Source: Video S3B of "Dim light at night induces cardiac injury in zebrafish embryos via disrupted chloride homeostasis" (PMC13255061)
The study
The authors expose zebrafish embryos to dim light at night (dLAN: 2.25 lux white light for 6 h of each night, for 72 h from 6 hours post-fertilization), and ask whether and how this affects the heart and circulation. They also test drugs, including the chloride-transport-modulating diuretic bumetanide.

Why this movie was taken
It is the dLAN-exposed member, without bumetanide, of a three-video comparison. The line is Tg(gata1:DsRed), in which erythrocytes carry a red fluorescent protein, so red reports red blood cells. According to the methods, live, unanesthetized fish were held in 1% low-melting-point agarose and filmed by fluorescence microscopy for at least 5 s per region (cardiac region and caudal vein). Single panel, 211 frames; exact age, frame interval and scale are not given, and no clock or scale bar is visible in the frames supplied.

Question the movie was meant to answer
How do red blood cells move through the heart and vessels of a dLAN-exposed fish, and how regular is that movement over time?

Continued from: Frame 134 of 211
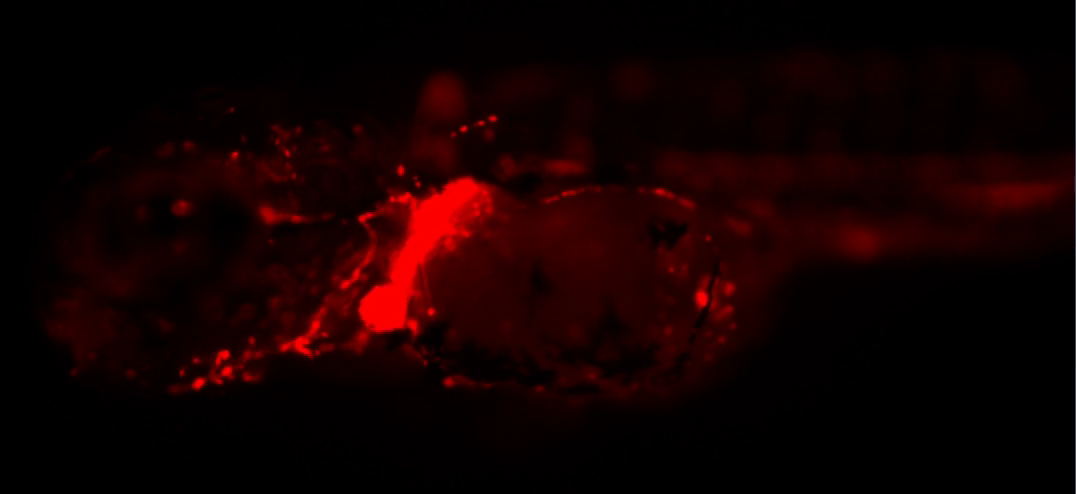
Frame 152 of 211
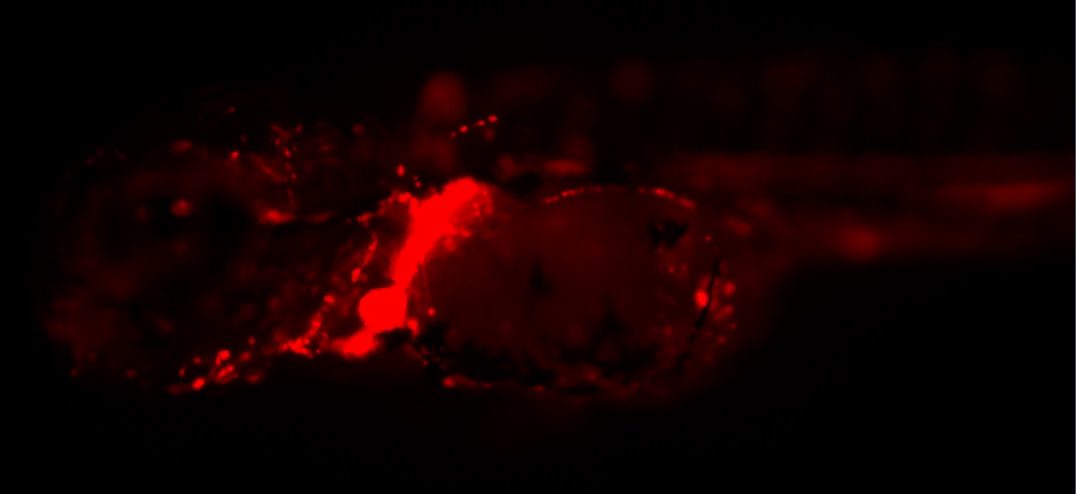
The heart spends this interval in its fifth long diastole, with the ventricle again refilling passively. The residual patch beside the atrium fades by about frame 137, then erythrocytes gather there from frames 140–143. By frame 152 they form a dense pool that reaches toward the outflow and joins the atrium broadly. The atrium stays distended as this pool grows, so blood is probably passing from the full venous column through an open atrioventricular valve.

The arch stream breaks into separate cells by frames 137–140, and these then barely advance, which makes a hidden ejection unlikely. Behind the eye, one erythrocyte seems to creep toward the cardinal vein through frame 146, fitting slow venous drainage between beats.

Refilling begins about 29 frames after its previous counterpart, so the slow rhythm holds. The next atrial contraction is due about now. The atrium has narrowed slightly where the venous column enters at frame 152, possibly its onset, but the change is too small to be sure.

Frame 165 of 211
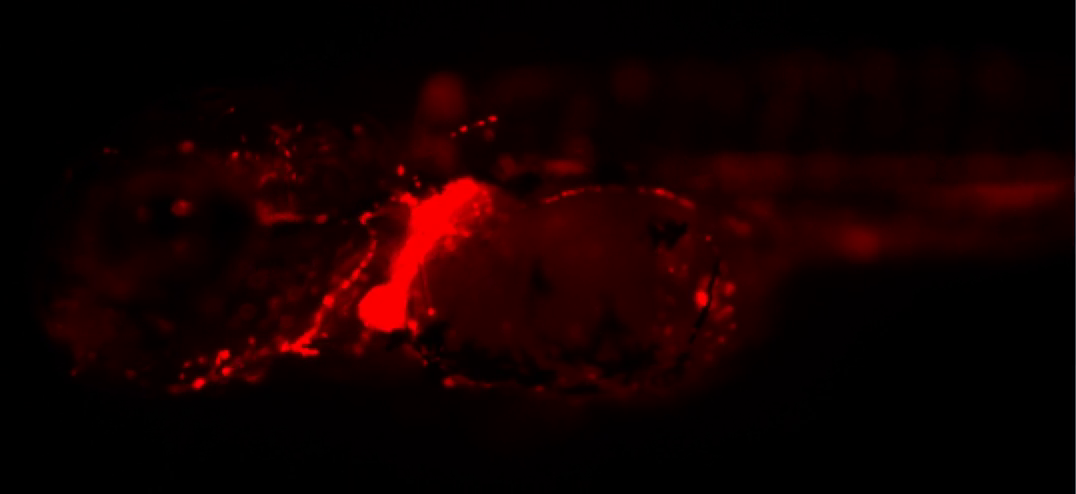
The heart completes its sixth beat, again with atrium before ventricle. The ventricle swells further by frame 154 while a broad link to the atrium remains, so the slight narrowing at frame 152 was probably the start of atrial contraction. By frame 156 the atrium is small, the ventricle is packed with erythrocytes to the outflow, and only a thin link joins them. The pool on the yolk side of the venous column reappears then and fades as the atrium refills, keeping its tie to atrial contraction.

Ejection begins between frames 156 and 159, sending a smooth stream around the arch's dorsal bend. The ventricle is a thin trail by frame 161 and a fading residual patch by frame 165, while the stream separates into a file of cells. Cells still packed at the outflow suggest the bulbus is not yet empty.

The thin-trail and residual-patch stages each recur 29 frames after the fifth beat's. Six beats without a dropped ventricular response support a slow, nearly regular pacemaker with intact atrioventricular conduction.

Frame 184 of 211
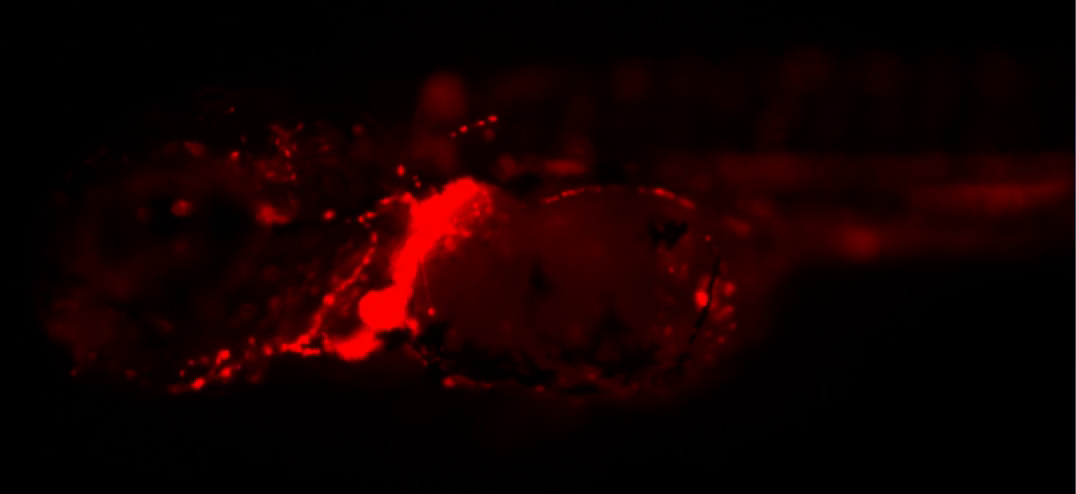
The heart passes through its sixth long diastole and has probably begun its seventh atrial contraction by frame 184. The faint residual patch beside the atrium persists to about frame 168. Erythrocytes then build up there from about frame 170 while the atrium stays distended, consistent with passive ventricular filling from the venous column. Between frames 181 and 184 the pool enlarges faster and reaches the outflow, while the atrium narrows slightly at its venous entry. The chambers remain broadly linked, as in the early atrial boost seen before.

Arch cells barely move after about frame 171, so a hidden ejection is unlikely, and those at the outflow stay largely in place too, probably stranded there. Flow elsewhere only slows. Cells under the jaw creep forward, patches in the presumed dorsal aorta drift tailward, and erythrocytes behind the eye keep moving toward the cardinal vein. A dense column in the trunk vessel below the aorta, probably the posterior cardinal vein, also inches headward. Residual pressure therefore still drives some circulation late in the pause.

Refilling starts about 28–29 frames after its previous counterpart, if the lingering patch is not mistaken for inflow, so the slow, nearly regular cycle continues.

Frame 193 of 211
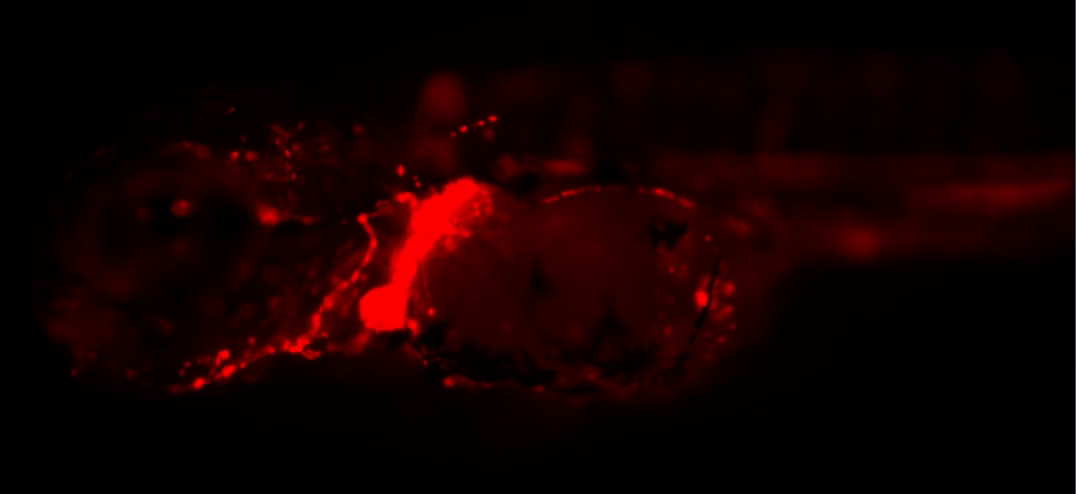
The heart completes its seventh beat, and the atrium again leads the ventricle. The atrium shrinks sharply from frame 184 to 187 while the ventricle becomes packed with erythrocytes and the broad link between them thins to a strand, confirming that frame 184 caught the start of atrial contraction. Ejection begins between frames 187 and 189: separate, nearly static cells in the arch branch merge into a smooth stream around its dorsal bend. The ventricle falls from a dense band at frame 190 to a faint trail at 191, and to a residual patch beside the refilled atrium at 193. Frame 190 repeats 189, so this emptying is less sudden than it looks.

The erythrocyte behind the eye keeps creeping toward the cardinal vein and dims as it leaves the visible stretch of vessel by about frame 189, with fainter cells following. Venous drainage from the head thus continues through the beat rather than starting with it.

The packed-ventricle and thin-trail stages recur about 30–31 frames after the sixth beat's. Cycle length therefore varies by a frame or two without steadily shortening, which fits a slow, nearly regular pacemaker without dropped ventricular beats, though its cause remains untested here.

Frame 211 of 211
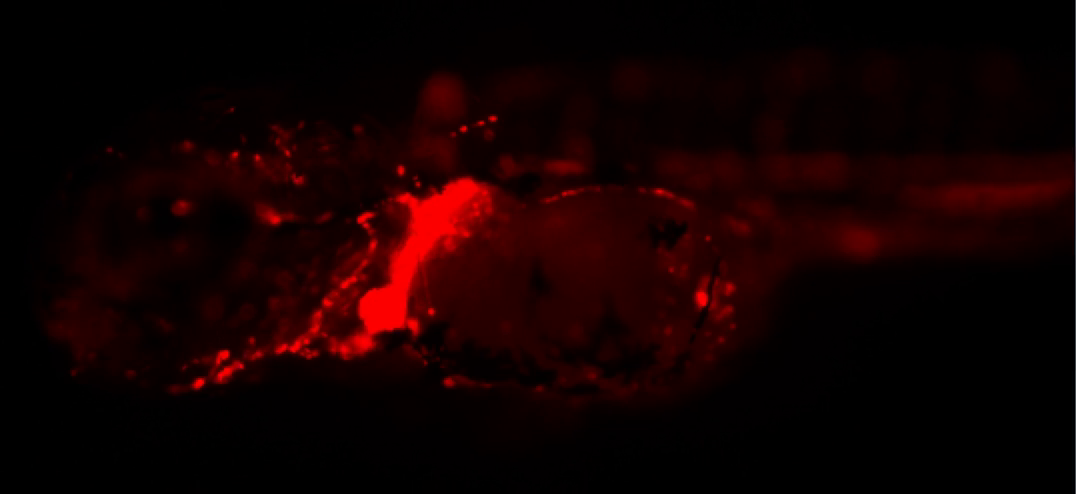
The heart spends the last frames in its seventh long diastole, and the movie ends with the ventricle passively refilled but no new contraction visible. The residual patch beside the atrium has faded to a small, dim remnant by frame 196. Erythrocytes then gather there from about frame 199 and form a dense pool reaching toward the outflow by frame 211. The atrium stays distended, so the full venous column probably replaces what passes through the open atrioventricular valve.

The arch stream breaks into separate cells by frame 199, and these then barely move, making a hidden ejection unlikely. The rest of the circulation slows without stopping: cells under the jaw creep forward and patches in the presumed dorsal aorta still drift tailward. In normal larvae older than two days, aortic velocity also stays above zero between beats (PMC1955438). The dense column in the presumed posterior cardinal vein has advanced headward by about half a yolk length since the first frame, so venous return from the trunk is slow but real.

Over the whole movie, seven ejections recur about every 30 frames, each following an atrial contraction. This supports slow, nearly regular pacing with preserved atrioventricular conduction. Without a frame rate, this movie alone gives neither absolute heart rate nor an effect of dim night light.

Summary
The zebrafish heart moves blood from a full venous column through the atrium and ventricle into the outflow tract and arch vessels. DsRed-labelled erythrocytes reveal each transfer. The ventricle first refills passively while the atrium stays distended, as in frames 94, 152 and 211. Atrial contraction then shrinks the atrium and packs the ventricle, which empties over about six frames. Nearly static arch cells merge into a stream, and the atrium refills as the ventricle empties, as seen by frame 44.

Seven ejections began near frames 7–8, 38, 70, 99, 128, 158 and 188, with intervals of about 29–31 frames (mean 30). Each followed an atrial contraction by a similar delay, about five to six frames between the half-way points of atrial and ventricular emptying. This fits a regular pacemaker with intact atrioventricular conduction, although the valve itself is unseen. Diastole filled most of each cycle, and arch flow nearly stopped during it. Other vessels only slowed: cells under the jaw crept forward, veins behind the eye drained throughout, and the blurred upper trunk vessel, probably the dorsal aorta, carried cells tailward about a sixth of a yolk length per beat. The movie ends at frame 211 in the seventh diastole, with the ventricle refilling.

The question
In the heart, erythrocytes move forward in separate pulses: passive filling, atrial boost, rapid ejection, then a long pause. Frames 34–44, 66–74 and 94–105 show this sequence, and frames 124–134, 152–165 and 184–193 repeat it. Seven beats without a dropped response indicate nearly regular motion, with no visible arrhythmia. About a fifth of frames repeat the one before, but motion catches up afterwards, so intervals are good to about one frame.

Trunk flow is blurred but readable. Aortic patches drift tailward in every phase, about three times faster around a beat than late in diastole. A dense column below, probably in the posterior cardinal vein, advances headward by about half a yolk length over the movie.

The cycle is long compared with the paper's other videos: about 10 frames in the probable untreated control (S3A), 11 with bumetanide (S3C), and 7 and 8 in the earlier pair S1A and S1B, presumably control and dLAN. If frame rates match, this heart beats at roughly a third of the control's rate. But frame rates are not stated, each video shows one fish, and the presumed dLAN fish in S1B does not share the slow cycle. A rate effect of dim night light is therefore suggested, not established. Saturation prevents measuring stroke volume.

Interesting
1. Small labelled clusters along the dorsal and posterior yolk and behind the head stay in place at nearly constant brightness throughout. They could be stalled or extravasated erythrocytes, or autofluorescent or reflective pigment cells. I am confident they persist, not what they are. An endothelial reporter, longer imaging and DsRed-negative siblings would distinguish these.

2. Arch flow nearly stops each diastole (frames 18–34 and 171–184), with cells stranded at the outflow, while the presumed aorta keeps flowing. Other arches or elastic recoil may supply the aorta while this arch stands still. The contrast is clear; its cause is a guess. Imaging all arches, bulbus diameter and cell speed while pacing the heart faster would test this.

3. A pool on the yolk side of the venous column brightens with each atrial contraction (frames 70, 98 and 156) and fades as the atrium refills. Its site is not covered by the column in diastole, so simple uncovering is unlikely. Backflow into the inflow tract fits; inflow tissue pulled into view remains possible. Unsaturated high-speed imaging with labelled endocardium could track cell direction.

4. The trunk venous column grows denser and its front moves at less than half the speed of the aortic patches. Blood may be pooling in the vein, or the vein may simply be wider than the aorta. In-focus imaging of both vessels over many beats would separate these.

